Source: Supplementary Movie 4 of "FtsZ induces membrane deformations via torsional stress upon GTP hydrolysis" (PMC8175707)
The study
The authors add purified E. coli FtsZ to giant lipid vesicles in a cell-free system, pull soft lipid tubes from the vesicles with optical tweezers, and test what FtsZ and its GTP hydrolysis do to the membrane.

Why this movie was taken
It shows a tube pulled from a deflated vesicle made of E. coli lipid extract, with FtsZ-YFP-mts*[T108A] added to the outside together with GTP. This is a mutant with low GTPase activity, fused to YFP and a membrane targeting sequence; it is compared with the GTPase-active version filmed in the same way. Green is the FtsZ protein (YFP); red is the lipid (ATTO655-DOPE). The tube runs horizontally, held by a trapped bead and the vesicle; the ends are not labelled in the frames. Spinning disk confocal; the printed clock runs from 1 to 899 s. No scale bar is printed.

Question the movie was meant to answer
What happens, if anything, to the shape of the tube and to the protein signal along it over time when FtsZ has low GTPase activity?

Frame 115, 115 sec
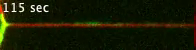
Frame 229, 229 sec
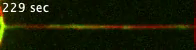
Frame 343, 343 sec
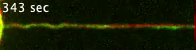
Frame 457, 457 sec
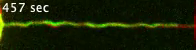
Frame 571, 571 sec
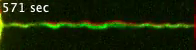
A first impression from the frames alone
A free FtsZ cluster carries a bend that changes side, and the bend locks after the cluster joins the neck coat. Seen: the first bend lies inside the densest cluster. It points to alternating sides until the cluster meets the neck coat at about 270-275 s. From about 283 s it keeps one direction, and it deepens from about 307 s. Inference: a short, intrinsically curved or twisted coat may turn freely around a fluid tube, so its torque dissipates. Joining an anchored coat would block that rotation and let twist become a lasting bend. The useful variable would then be rotational anchoring, not only the amount of FtsZ. Alternatives are thermal sideways fluctuation of a locally softened segment, or a density threshold crossed at the same moment.

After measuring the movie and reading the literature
Floating protein coils turn until joined, then lock
In one lipid tube, two floating patches of the division protein FtsZ bent the tube in a direction that kept changing at random, as if the patch turned freely, and both took a fixed direction within seconds of touching the protein coat that runs back to the vesicle.

FtsZ added outside a soft lipid tube gathers in patches that drift along it, and the paper shows that covered tubes become helical. The first reader noticed a patch whose bend swaps sides until it meets the coat at the vesicle neck. That is seen in the pixels. The bend is about four times bare-tube fluctuation and appears in both channels. Its orientation is scattered until 277 s (R=0.22), turns over last at 283-285 s, wobbles on one side until 305 s (R=0.82), then holds (R=0.98). The neck gap fills at 273-279 s.

A cleaner case comes later in the same tube. A third patch reorients at random until 449 s; its gap to the coat closes between 445 and 451 s and the orientation freezes then (R 0.29 to 0.94). Its FtsZ signal is 290 before and 294 after, so a density threshold does not explain it. The count is 2 of 3 patches in one tube; the second patch was never clearly separate.

Two checks were added. Sliding along the tube is too small to mimic the turning, and coat already joined held its orientation in the very frames in which the third patch turned. Bend size before the lock varies less than a soft, randomly bent segment would. In the GTPase-active Movie 3 a floating patch keeps a large bend while its orientation wanders with no net direction. A short stiff helix turning by Brownian motion fits; this is inferred from a two-dimensional projection. The low-GTPase mutant turns too, so strong GTPase activity is not required.

Against the reading: the Movie 3 merger gave only partial steadying and loosened the bead-side coil; the far end of the joined coat stayed loose until about 611 s; a brightness dip lies inside the first transition; the third patch's phase at a fixed point drifts over 80 s.

The reader's further idea, that joining turns wasted twist into a lasting bend, is not supported. The bend is nearly as large before contact as just after, the largest bends in Movie 3 are free, and deepening in the first patch goes with rising FtsZ. Joining goes with a fixed orientation; it does not make the bend. That anchoring at the vesicle is the cause is untested: nothing was cut or bleached.

The source paper says, as an analogy, that a loose end would only rotate, but Figs. 2, 3 and S2 show stills, densities and pitches, not turning or locking. Searches did not find the event elsewhere.

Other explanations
1. Sideways thermal fluctuation of a softened segment: predicts bend-size CV about 0.5; observed 0.30-0.33, and 0.23 in Movie 3. The green trace alone is noisier (CV 0.45-0.48 before locking) and could not exclude it. 0.08.
2. Density threshold: possible for cluster 1 alone (green 367, 379, 435); cluster 3 locks at unchanged 290 to 294, below cluster 1's level while turning. As a general rule 0.1.
3. More drag from a longer coat, or weak elastic coupling, without true anchoring: cluster 1 holds phase cosine 0.965 over 80 s, too long for a few-fold slowing. Cluster 3's fixed-point phase decays to 0.08 at 80 s, partly because bends slide along the tube, and the distal coat stays loose. 0.2.
4. Stiffening or a further filament rearrangement at the joint, not anchoring as such: not separable here. 0.15.
5. Axial sliding of a fixed bend: excluded at the size needed. 0.03.
6. Treadmilling-driven turning: the low-GTPase mutant turns too and no net direction was found. 0.05.
7. Focus, jitter, channel lag: agreement of both channels, three wavelengths and unchanged jitter speak against. 0.04.
8. Coincidence of contact and lock: 2 events only; each ranks first among circular shifts (1 of 59, 1 of 71). 0.1.

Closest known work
Nearest, opened: PMC8175707 (source). Same tubes, helical deformation and the statement, as an analogy, that a loose end only rotates. Left as new: measured random reorientation of floating patches, in low-GTPase FtsZ too, and its arrest on joining the neck coat.
Opened in passages: PMC6355196 (dynamin simulation): filament rotation gives a torque on a membrane neck; no coat turning about a tube, no joining event.
Abstract only: PMC7260168, PMC7260177 (ESCRT-III helical membrane tubes), no orientation over time; PMC4956757 (I-BAR nanotubes), tube shape and stiffness; PMC5979038 (FtsZ rings on flat membranes).
Remembered lead, not tested: dynamin twisting on tethered versus free tubes; two searches did not return it.

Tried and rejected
Green centreline on bare tube: too noisy (bend SD 0.20-0.45 px), so red was used. Cluster 2 as a third test: gap never clearly open, weak bend. Directed rotation: none found. Movie 3 merger at about frames 397-413: mid patch steadier (lag-1 cosine 0.50 to 0.69) but not fixed, and bead-side coil looser (0.93 to 0.45, later 0.80). Distal coat as a further lock test: loose for 160 s although joined. Neck coat at x 18-22 as a steady control (R 0.96-0.97): not relied on, since the vesicle neck's own shape can give a constant bend there. Movies 5 and 2: unsuitable.

